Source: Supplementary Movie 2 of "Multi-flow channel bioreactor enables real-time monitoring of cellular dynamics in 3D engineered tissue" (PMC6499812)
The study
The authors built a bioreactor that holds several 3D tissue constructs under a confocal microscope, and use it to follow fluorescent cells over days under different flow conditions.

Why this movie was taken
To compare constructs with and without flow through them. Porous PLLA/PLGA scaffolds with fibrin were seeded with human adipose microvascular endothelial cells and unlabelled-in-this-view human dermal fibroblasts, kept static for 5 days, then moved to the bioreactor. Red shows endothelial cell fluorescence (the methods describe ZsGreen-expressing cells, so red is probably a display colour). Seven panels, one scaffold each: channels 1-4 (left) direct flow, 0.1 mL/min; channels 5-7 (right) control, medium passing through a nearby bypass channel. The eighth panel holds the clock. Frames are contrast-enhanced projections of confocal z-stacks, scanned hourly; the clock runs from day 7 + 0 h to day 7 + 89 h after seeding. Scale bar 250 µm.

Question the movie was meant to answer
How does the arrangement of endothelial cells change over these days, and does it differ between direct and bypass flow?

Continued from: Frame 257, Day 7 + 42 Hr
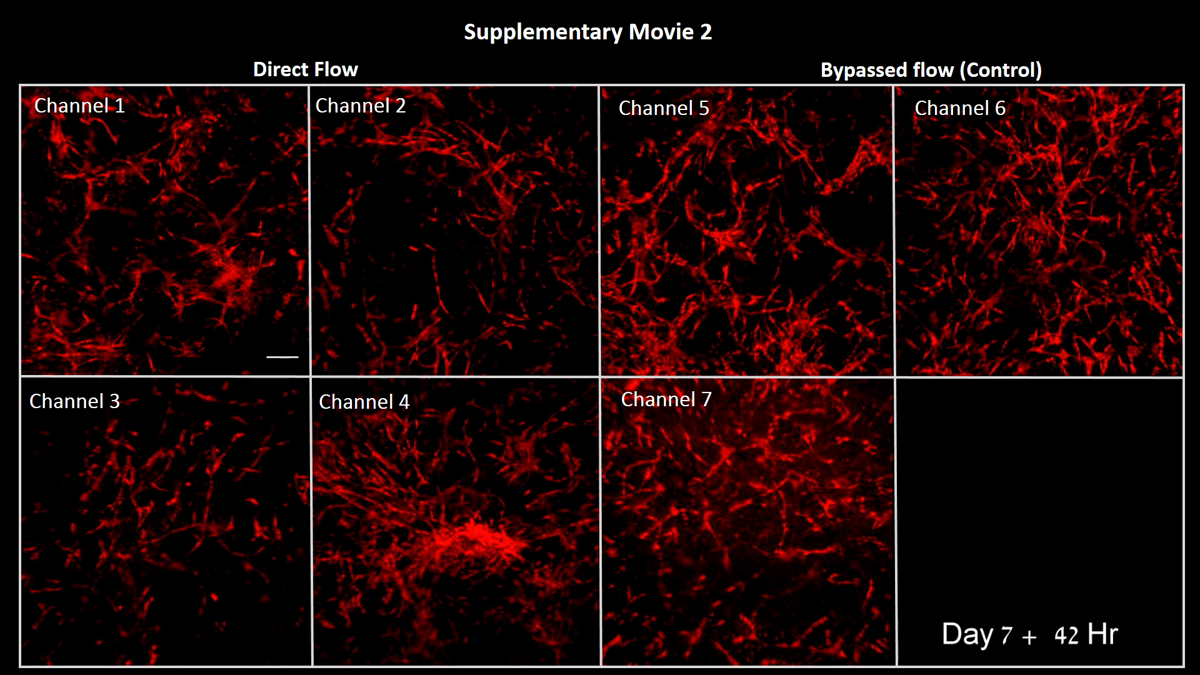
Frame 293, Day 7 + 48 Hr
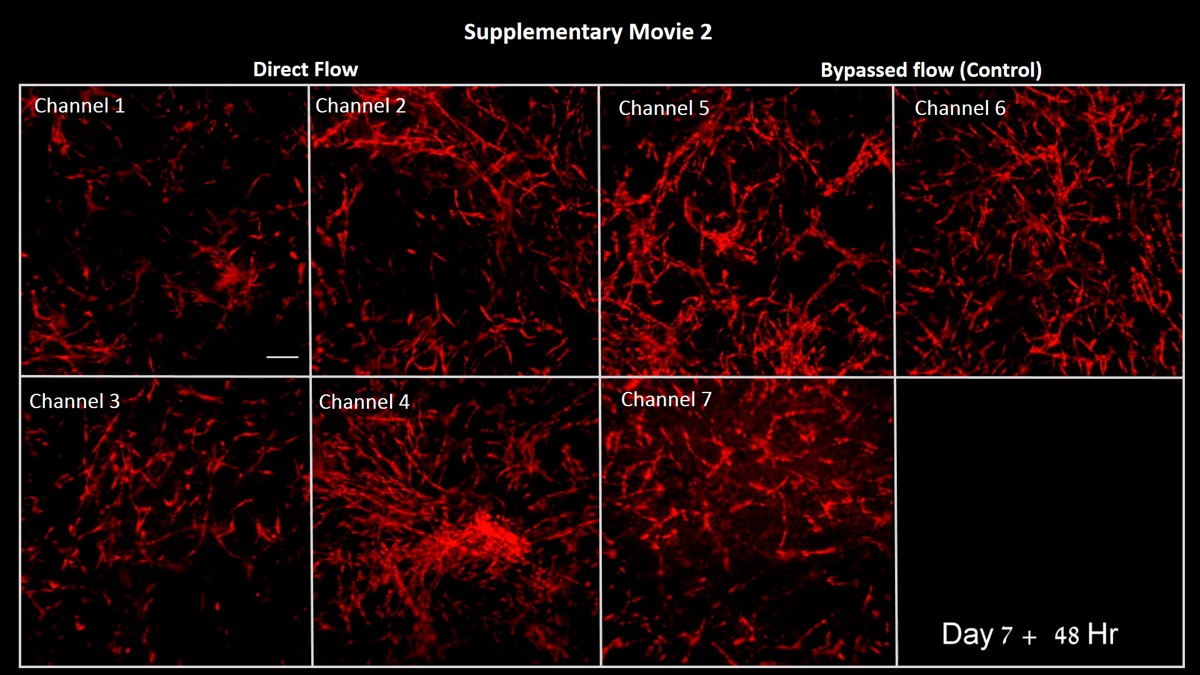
The endothelial cells keep their main network positions over these six hours, with gradual consolidation in direct-flow channel 2. Its upper cords thicken into overlapping bundles, and slender cells fill the right side and lower margin, probably by recruitment along existing cords, although tissue coming into the imaged depth could add to this. The line of cells rising into its cell-poor centre is fainter against the brighter surroundings but still in place, so that limited invasion is holding.

In channel 4, the arched aggregate becomes more wedge-shaped while long cells from the upper left remain aimed at it, consistent with continued traction on fibrin. Channel 1 flickers from hour to hour, which is a depth or signal effect, but its upper cords also look more interrupted whenever they return, so some real loosening into separate cells is likely. Its right-hand cluster and lower-left strands persist.

In control channel 5, the second sprout reaches the lower cells, so cords now enclose the cell-poor space between them. In channel 6, cells near the right margin grow longer and more of them lie along the same diagonal. New links and new order are therefore appearing under bypass flow, while the direct-flow replicates still diverge, so no consistent flow effect is evident.

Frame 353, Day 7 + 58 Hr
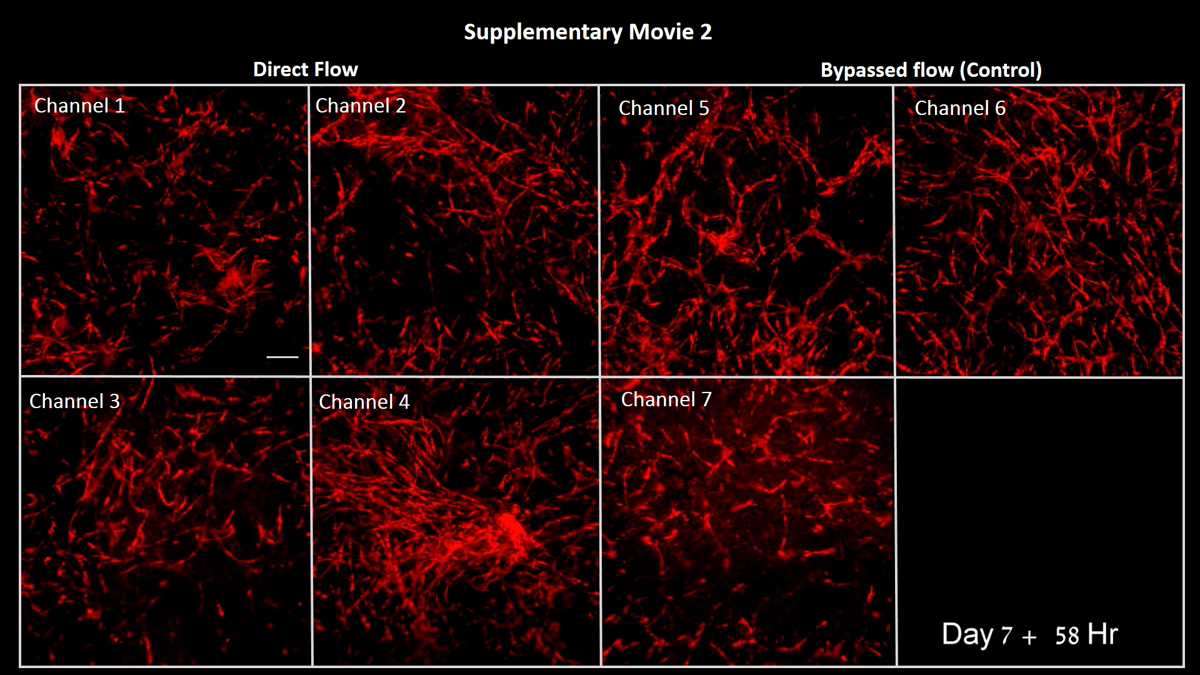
The endothelial cells in direct-flow channel 4 are moving as a group. The wedge-shaped aggregate shrinks to a smaller core that travels right by about a tenth of the field's width in ten hours, roughly 20 µm per hour by the scale bar, while its left part opens into long, nearly parallel strands leading into it. Cell groups elsewhere in the same construct hardly move sideways, so tissue drift is not the cause. Slender cells ahead of the core travel the same way, so the core is not simply gathering its surroundings; it is either migrating together or being drawn by tension from further right, with fibrin fibres aligned behind it.

Control channel 6 shows the strongest ordering: its cells become longer, and those in its right half swing into a shared diagonal. Elongation and alignment do not require direct flow. Channel 5 keeps its cords and bridges.

Channel 1's cells become visible again around the same right-hand cluster, but its upper cords stay broken into short, separate cells, so some cord dissociation is real. Channel 3 dims briefly and recovers within about two hours, too quickly for regrowth. Channel 2 keeps its upper cords and its central line of cells, though its lower margin looks thinner, so the consolidation has not clearly continued.

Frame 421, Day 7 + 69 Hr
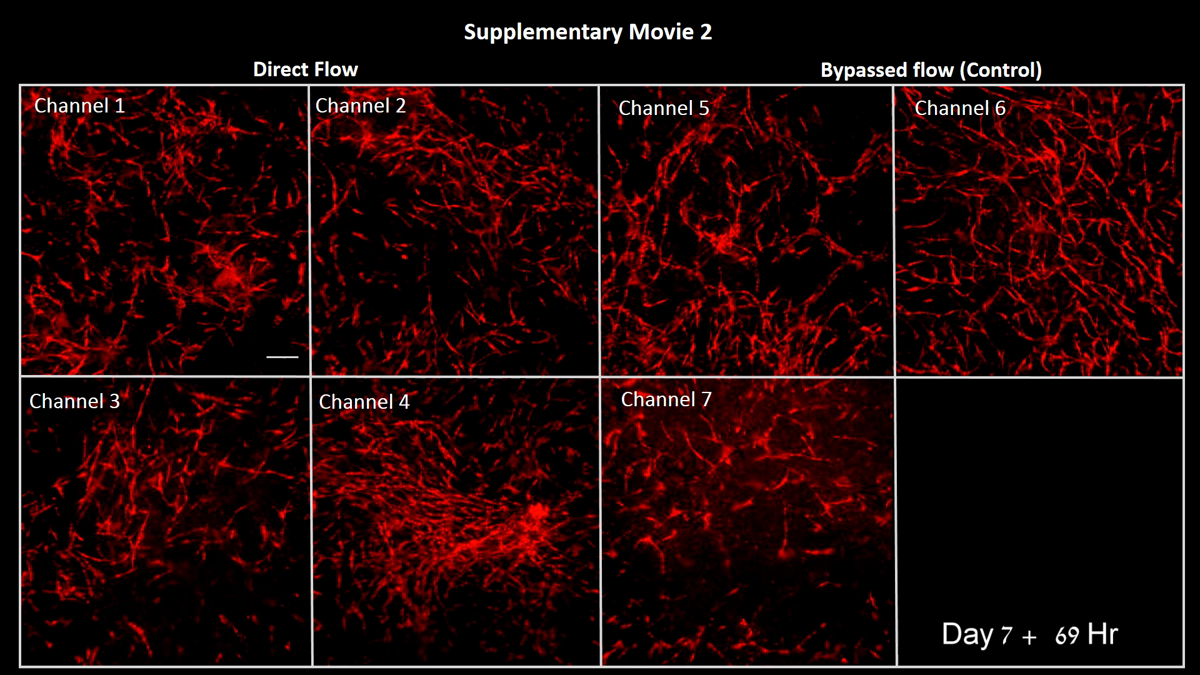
The endothelial cells in direct-flow channel 4 continue to move as a group. The core shrinks further and travels steadily right by nearly another tenth of the field's width, while the cells trailing it spread into a broad fan of slender, nearly parallel strands. Tension along aligned fibrin with cells crawling along it would explain this, and cells left behind in the fan could be what shrinks the core. Because cells ahead of the core still move the same way, the pull, if there is one, probably comes from beyond it.

In channel 2, the line of end-to-end cells in the once sparse centre persists, and more slender cells appear around it. Its upper bundles loosen into separate strands, many lying along a common diagonal on the right. Channel 1's signal rises, but as scattered elongated cells where continuous cords used to run; its cords have come apart while their cells seem to survive. In channel 3, cells toward the lower left gather into curved strands that fan from one point.

Control channel 6 keeps lengthening its cells into smoother, aligned strands, so this proceeds under bypass flow too. Channel 5 keeps its cords and bridges, and channel 7 changes little.

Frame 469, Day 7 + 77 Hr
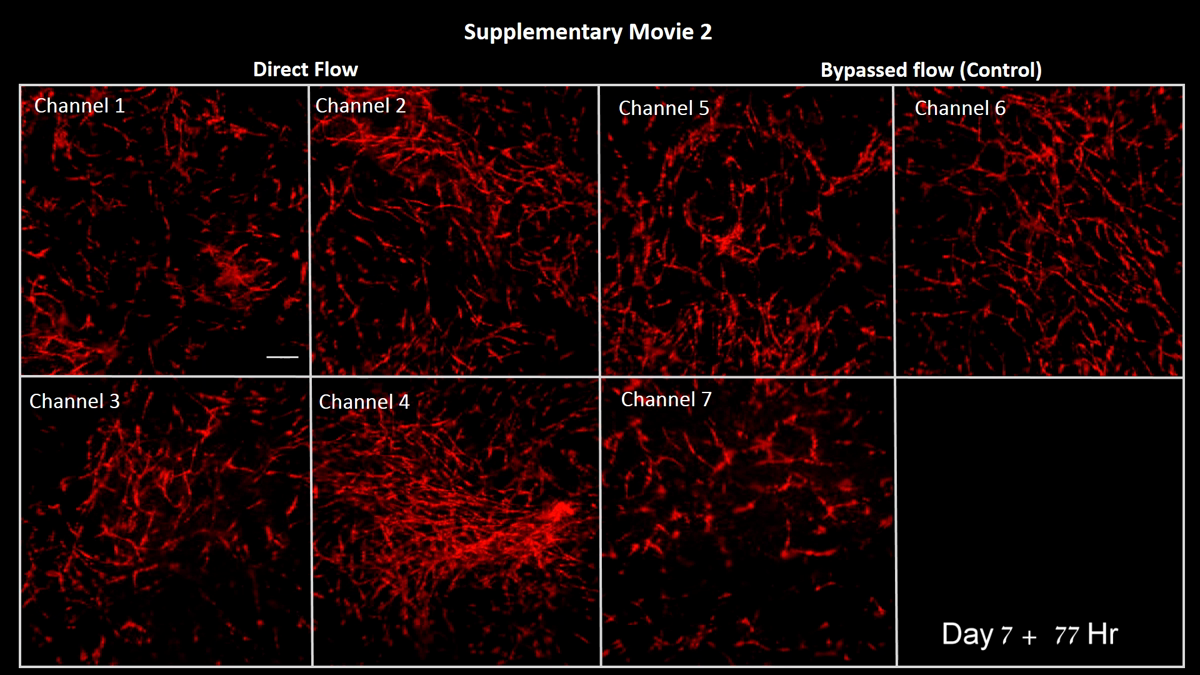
The endothelial cells in direct-flow channel 4 keep moving as a group: the core travels further right and stretches into a narrow tip, while the strands trailing it spread into a wider fan. Its slow, constant direction against nearly stationary neighbours still favours collective migration or long-range fibrin tension over drift.

All three control constructs lose signal within the same hour, near 74 h: about a quarter to a third in channels 5 and 6 and over two fifths in channel 7. Three separate tissues changing together points to the imaging or to that whole bioreactor, not to regression in each. The thinner, more broken look of channel 5's cords and the emptier lower left of channel 6 start then, and both keep their paths. In channel 7 the same change clears the haze and exposes branched cells in their old positions around a small rounded gap, so this is better visibility, not sudden sprouting. Channel 6's right-hand cells stay lined up along their shared diagonal, as ordered as before, so order does not need direct flow.

Channel 2's upper bundles hold, and the line of cells in its centre is still present, which supports lasting invasion there. Channel 1 dims late around the same cluster.

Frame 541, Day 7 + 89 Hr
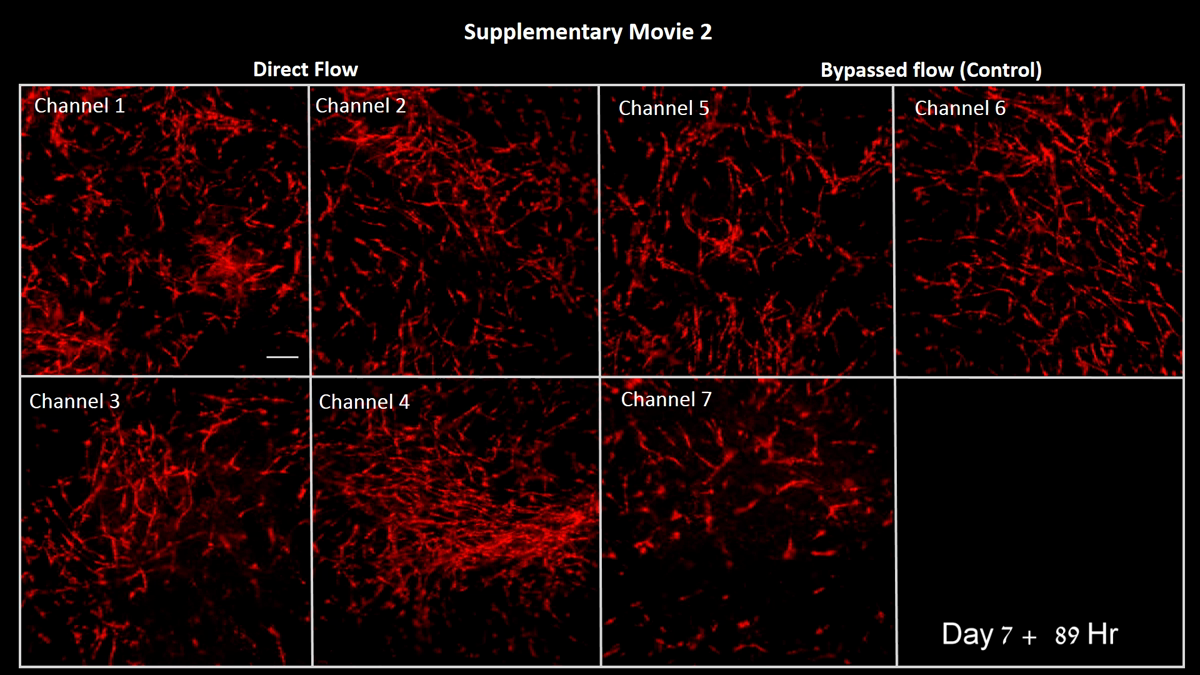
The endothelial cells in direct-flow channel 4 carry their core to the right edge of the field by about 83 to 85 h, and much of it has crossed out of view by 89 h, leaving a broad band of nearly parallel cells leading to that edge. It moved away; it did not disperse. The core and the cells ahead of it travelled together past stationary neighbours, so I would correct my "pulling centre" reading: the group was either migrating collectively or drawn by traction or an anchor beyond the field.

In channel 3, the fan at the lower left tightens into a bundle of parallel, curved strands by about 85 h. In channel 2, a second strand rises beside the central line and more slender cells occupy the once sparse space. Channel 1's finer cells refill within about four hours around the same cluster, so they were not lost, but they do not rebuild its early cords.

Control channel 6 keeps its diagonally aligned cells. Channel 5's cords and bridges persist, dimmer since the shared signal loss, and many of its lower cells stand parallel. Channel 7's branched cells fade late. Networks therefore persist and remodel under both conditions, and these seven variable constructs show no consistent flow effect; lumens remain untested.

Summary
Human endothelial cells build vessel-like networks by elongating, crawling through fibrin and joining neighbours. Fibroblasts, unseen here, probably help by secreting growth factors and pulling on matrix. At 0 h, cords and aggregates already existed in both groups, so the movie mainly shows remodelling. In channel 5, a sprout bridged a cell-poor space by about 7 h, thinned near 28 h, re-formed thicker, and was joined by a second bridge by 48 h; both persisted. Channel 6's short cells lengthened and its right-hand cells turned into a shared diagonal, mostly between 42 and 58 h. In channel 4, a broad aggregate compacted by 32 h, then its core travelled right at roughly 20 µm per hour, about a third of the field's width from 42 h until it reached the edge at 83 to 85 h, trailing nearly parallel cells. Neighbouring cells hardly moved sideways, so this is not drift. In channel 2, a line of cells entered the sparse centre by about 33 h and stayed, and more followed. Channel 1's clusters persisted, but its cords came apart into separate, surviving cells from about 30 to 70 h. Abrupt dimming, at 31 to 32 h in three direct-flow constructs and at 74 h in all three controls, struck separate tissues together, so it was probably not vessel regression.

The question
The movie answers the question partly. Endothelial cells elongate, align, bridge gaps and rearrange over days: compare 0, 48 and 89 h in channels 2, 4, 5 and 6. It does not show a consistent flow difference. Measured against each construct's own start, cells become more parallel in two of four direct-flow constructs (2 and 4) and two of three controls (5 and 6), and not in channels 1, 3 and 7. New bridges are clearest in a control, whereas cord dissociation is clearest under direct flow in channel 1. The groups differed at 0 h, and the shared signal losses confound cell density. A modest effect on migration remains possible: in the authors' tracked tip cells from these same scaffolds (a companion movie, first 31 h or so), path lengths are alike, but net displacement is about a third greater under direct flow. Channel 4 drives much of that, and single constructs overlap, so more replicates are needed.

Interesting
1. Channel 4's core travels for more than 40 h with cells ahead of and behind it aligned. This could be collective migration or long-range fibrin tension; I am confident of the movement and that it is not drift, unsure of the cause. Tracking beads in fibrin would separate the two: fibrin should move with the core if it is pulled, and blebbistatin should then slow both.

2. Channel 6's cells align under bypass flow, so direct perfusion is not required for order. In strained co-cultures of these cell types, endothelial cells followed the alignment of fibroblasts (PMC6145399), so unseen fibroblasts may guide them here. I am confident of the alignment, not of its cause. Imaging fibrin fibres and fibroblasts together, then omitting fibroblasts, would test this.

3. Cell-poor spaces have different fates: channel 5's are spanned by a few lasting bridges, whereas channel 2's fills gradually along and around one line of cells. Some may be polymer or open pore, others fibrin that cells can enter. Confidence is moderate for the line itself, which lasts about 50 h, and low for the material beneath it. Imaging scaffold and fibrin with single-cell tracking through full depth would tell.

